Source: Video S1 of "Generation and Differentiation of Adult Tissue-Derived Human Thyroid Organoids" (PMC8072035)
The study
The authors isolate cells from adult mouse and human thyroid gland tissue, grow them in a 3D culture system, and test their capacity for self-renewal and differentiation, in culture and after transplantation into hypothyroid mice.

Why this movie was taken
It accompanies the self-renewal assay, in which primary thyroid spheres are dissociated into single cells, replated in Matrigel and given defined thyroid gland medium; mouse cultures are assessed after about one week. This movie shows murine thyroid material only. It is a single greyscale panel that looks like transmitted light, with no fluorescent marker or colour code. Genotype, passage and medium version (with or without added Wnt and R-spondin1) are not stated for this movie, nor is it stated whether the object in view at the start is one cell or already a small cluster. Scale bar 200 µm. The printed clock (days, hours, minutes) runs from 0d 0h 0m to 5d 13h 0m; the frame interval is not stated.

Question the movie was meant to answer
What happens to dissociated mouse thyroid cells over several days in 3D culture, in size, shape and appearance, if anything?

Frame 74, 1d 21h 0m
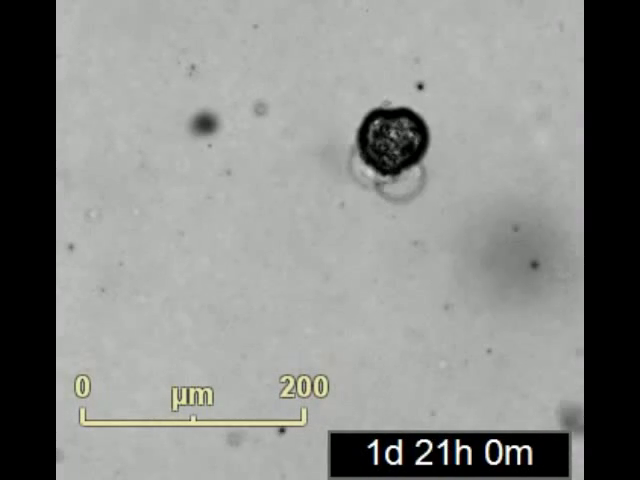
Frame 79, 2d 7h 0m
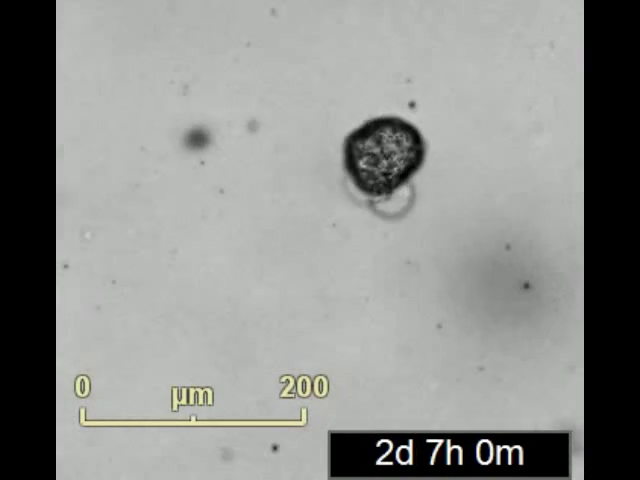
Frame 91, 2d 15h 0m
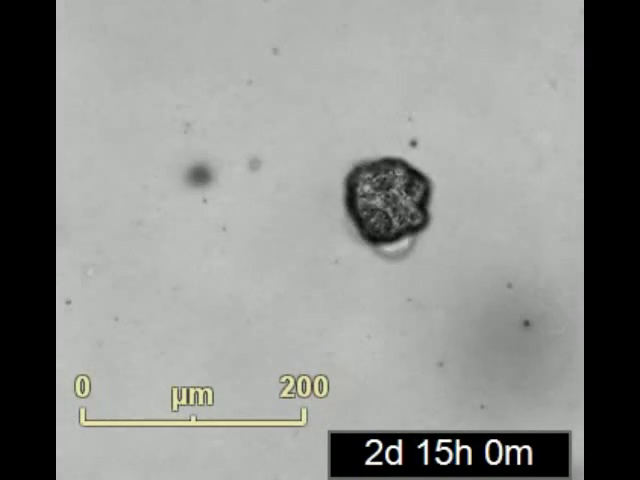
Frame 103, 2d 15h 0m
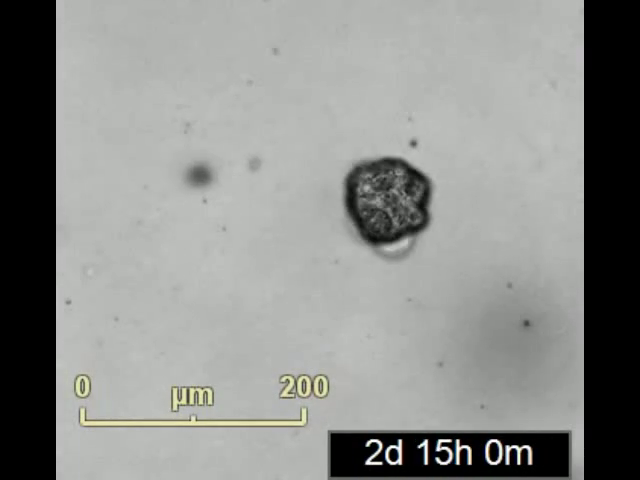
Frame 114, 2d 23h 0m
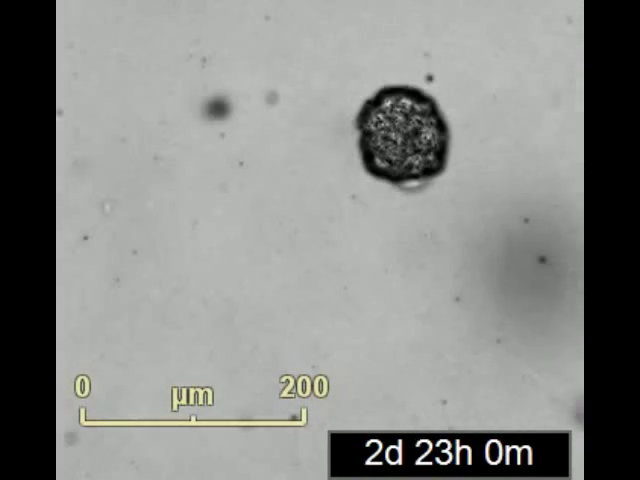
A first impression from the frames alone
The clear shell stays fixed in the gel for about two days and the growing body fills it, so it may be an empty pocket or matrix shell and not a cyst. Seen: after 1d 21h the larger bulge neither swells nor visibly collapses. Its outer edge stays nearly fixed relative to nearby specks while the dense body advances over it, leaving a crescent at 3d 21h and nothing visible at 4d 3h. At 3d 14h the body shifts past it. Inference not raised in the notes: this also fits a fluid-filled cavity left in the gel, perhaps lined by deposited basement membrane, when the lobe retracted or turned away. Regrowth into a ready-made space would then partly direct where the sphere expands. Against it, the bulge slightly exceeds the lobe's last recorded footprint, although the 5 h gap leaves room for movement. Ghosts of dead cells and stalled cysts remain possible.

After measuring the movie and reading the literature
Organoid overgrows a clear pocket fixed in gel
In a time-lapse of one mouse thyroid organoid, two clear, thin-rimmed pockets appear beside it within five hours, and the larger one stays almost fixed in the surrounding gel for about two days while the organoid grows over it, but what the rim is made of cannot be told.

What cannot be tested comes first: this is one event in one organoid, with no label for matrix, membrane or death, and one check went against the reader's idea of a space vacated by a lobe.

A mouse thyroid organoid growing in Matrigel acquires two clear, thin-rimmed caps between 1d16 and 1d21. The first reader said the larger cap is fixed in the gel and is filled by the organoid. That holds. The file has 18 true time points, each repeated. Specks on two sides of the organoid drift together, and once that drift is removed the larger rim stays within 2 to 4 µm for 41 h, depending on which speck is used. Over the same time the organoid's edge advances 13-15 µm, and 25 µm by 3d21. The pocket is 56% filled at 2d15 and 94% at 3d21. At 3d14 the organoid shifts 20 px left, the crescent reopens and the rim stays. The larger rim is therefore held by the gel, not by the organoid, which argues against a living, attached cyst.

The smaller shell does not share this evidence. It could be tracked at only two time points and moved inward by about 10-28% of its radius; the larger rim may also have moved in slightly then. Partial deflation is possible.

The caps appear with the only fall in organoid area in the usable series, 3564 to 3195 µm2, while a nearby speck stays sharp. Nearly all the lost footprint lies inside the shells, yet only 29% of the larger and 49% of the smaller clear area had been organoid at 1d16. They are not simple moulds of the recorded lobe. Fluid lifting the gel away, swollen dying cells, or a lobe that moved unseen would each fit. A ghost of dead cells caught in gel would stay fixed too, so fixation does not prove a matrix pocket. I hold a pocket and a ghost equally likely.

That the pocket steers growth is not supported: only 1 of 6 intervals put most net gain there.

The source paper cites the movie for self-renewal; the caps were not found in the text passages, Figures 1-2, Figure S1 or supplement text consulted. Shells outlasting cells are known: collagen cages around mammary organoids and basement membrane halos in acini, both after detergent. What is left as new is a spontaneous case overgrown by the same living organoid. Ten keyword searches found no such report, which is a limited test.

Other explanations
1. Ballooned or dying cells leaving membrane ghosts (about 40%). For: two smooth arcs with a cusp and dark specks, sudden appearance, loss of body area, a small extra bleb on top at 1d21, shells larger than the recorded lobe, inward movement of the smaller shell. Against: 32 and 45 µm is large for single cells; no fragmentation of the larger rim over 41 h. A ghost embedded in gel would also stay fixed, so fixation does not decide.
2. Cyst or lumen lobe (about 15%, mostly stalled or burst). For: thyroid cells make lumens; slight early shrinkage could be deflation. Against: no swelling, no thick cell wall, not carried with the body at 3d14, body advances through it.
3. Focus or optical halo (under 5%). Against: nearby speck equally sharp at onset; outline does not follow the body edge.
4. Stage or gel drift making the rim seem fixed: unlikely. Two specks and their mean all give a rim range of 2.3-4.5 px against 14-28 px of body advance.
5. Pocket steers growth: not supported. 90% of net gain from 2d7 to 2d15 fell in the 120-degree pocket sector, but 6% (1d21-2d7), 41% (2d15-2d23), -9% (2d23-3d7), 5% (3d7-3d14), 36% (3d14-3d21): 1 of 6 intervals. A sector of that width would get about 33% by chance of angle. Body displacement and growth cannot be separated.

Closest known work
Nearest: PMC8115695 (opened by passages; Buchmann 2021). Mammary organoid branches build a collagen cage that keeps its shape after Triton removes or collapses the cells, and is visible in brightfield. Same: a shell outlasting its occupants. Differs: collagen I, detergent, no spontaneous refilling in the passages read.
PMC4684506 (opened by passages; Acinar cage 2015): detergent-treated MCF10A acini in EHS matrix swell, cell-free clefts open, and a collagen IV halo persists. Same: clear cleft and persistent rim in a Matrigel-type gel. Differs: detergent-killed cells, no living body regrowing in the passages read.
PMC7612859 (opened by passages): Matrigel is mainly linear and slowly relaxes to zero stress, which counts against easy plastic moulding.
PMC5394772 (opened by passages): thyrocyte 3D time-lapse; central lumens, no flank pocket in the passages read.
PMC8394122 (opened by passages): acinar protrusions and their retraction; no pocket.
PMC6934680 (seen in checks, not opened): pressure in mammary organoids in hydrogel.
Left as new: only the undrugged, spontaneous appearance and later overgrowth of such a compartment by the same living thyroid organoid, n = 1.

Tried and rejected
Far-blob registration alone gave an apparent 9-10 px rim drift shared by two local specks, so local registration was used. My first claim of 2 µm fixation rested on one speck; a second speck and their mean widen it to 2-4 µm, and the smaller shell failed the fixation test at its only two trackable points. Radius of later circle fits is poorly constrained (38-45 µm diameters). Automatic speck search locked onto the body edge at late times; the lower-left speck at 4d3 is a mistrack. The 5d13 area was discarded because the mask merged with the blurred neighbour. No rim fit at 3d21; sliver by eye. Growth steering: 1 of 6 intervals, rejected. Volume match is a rough sphere model and falls short.

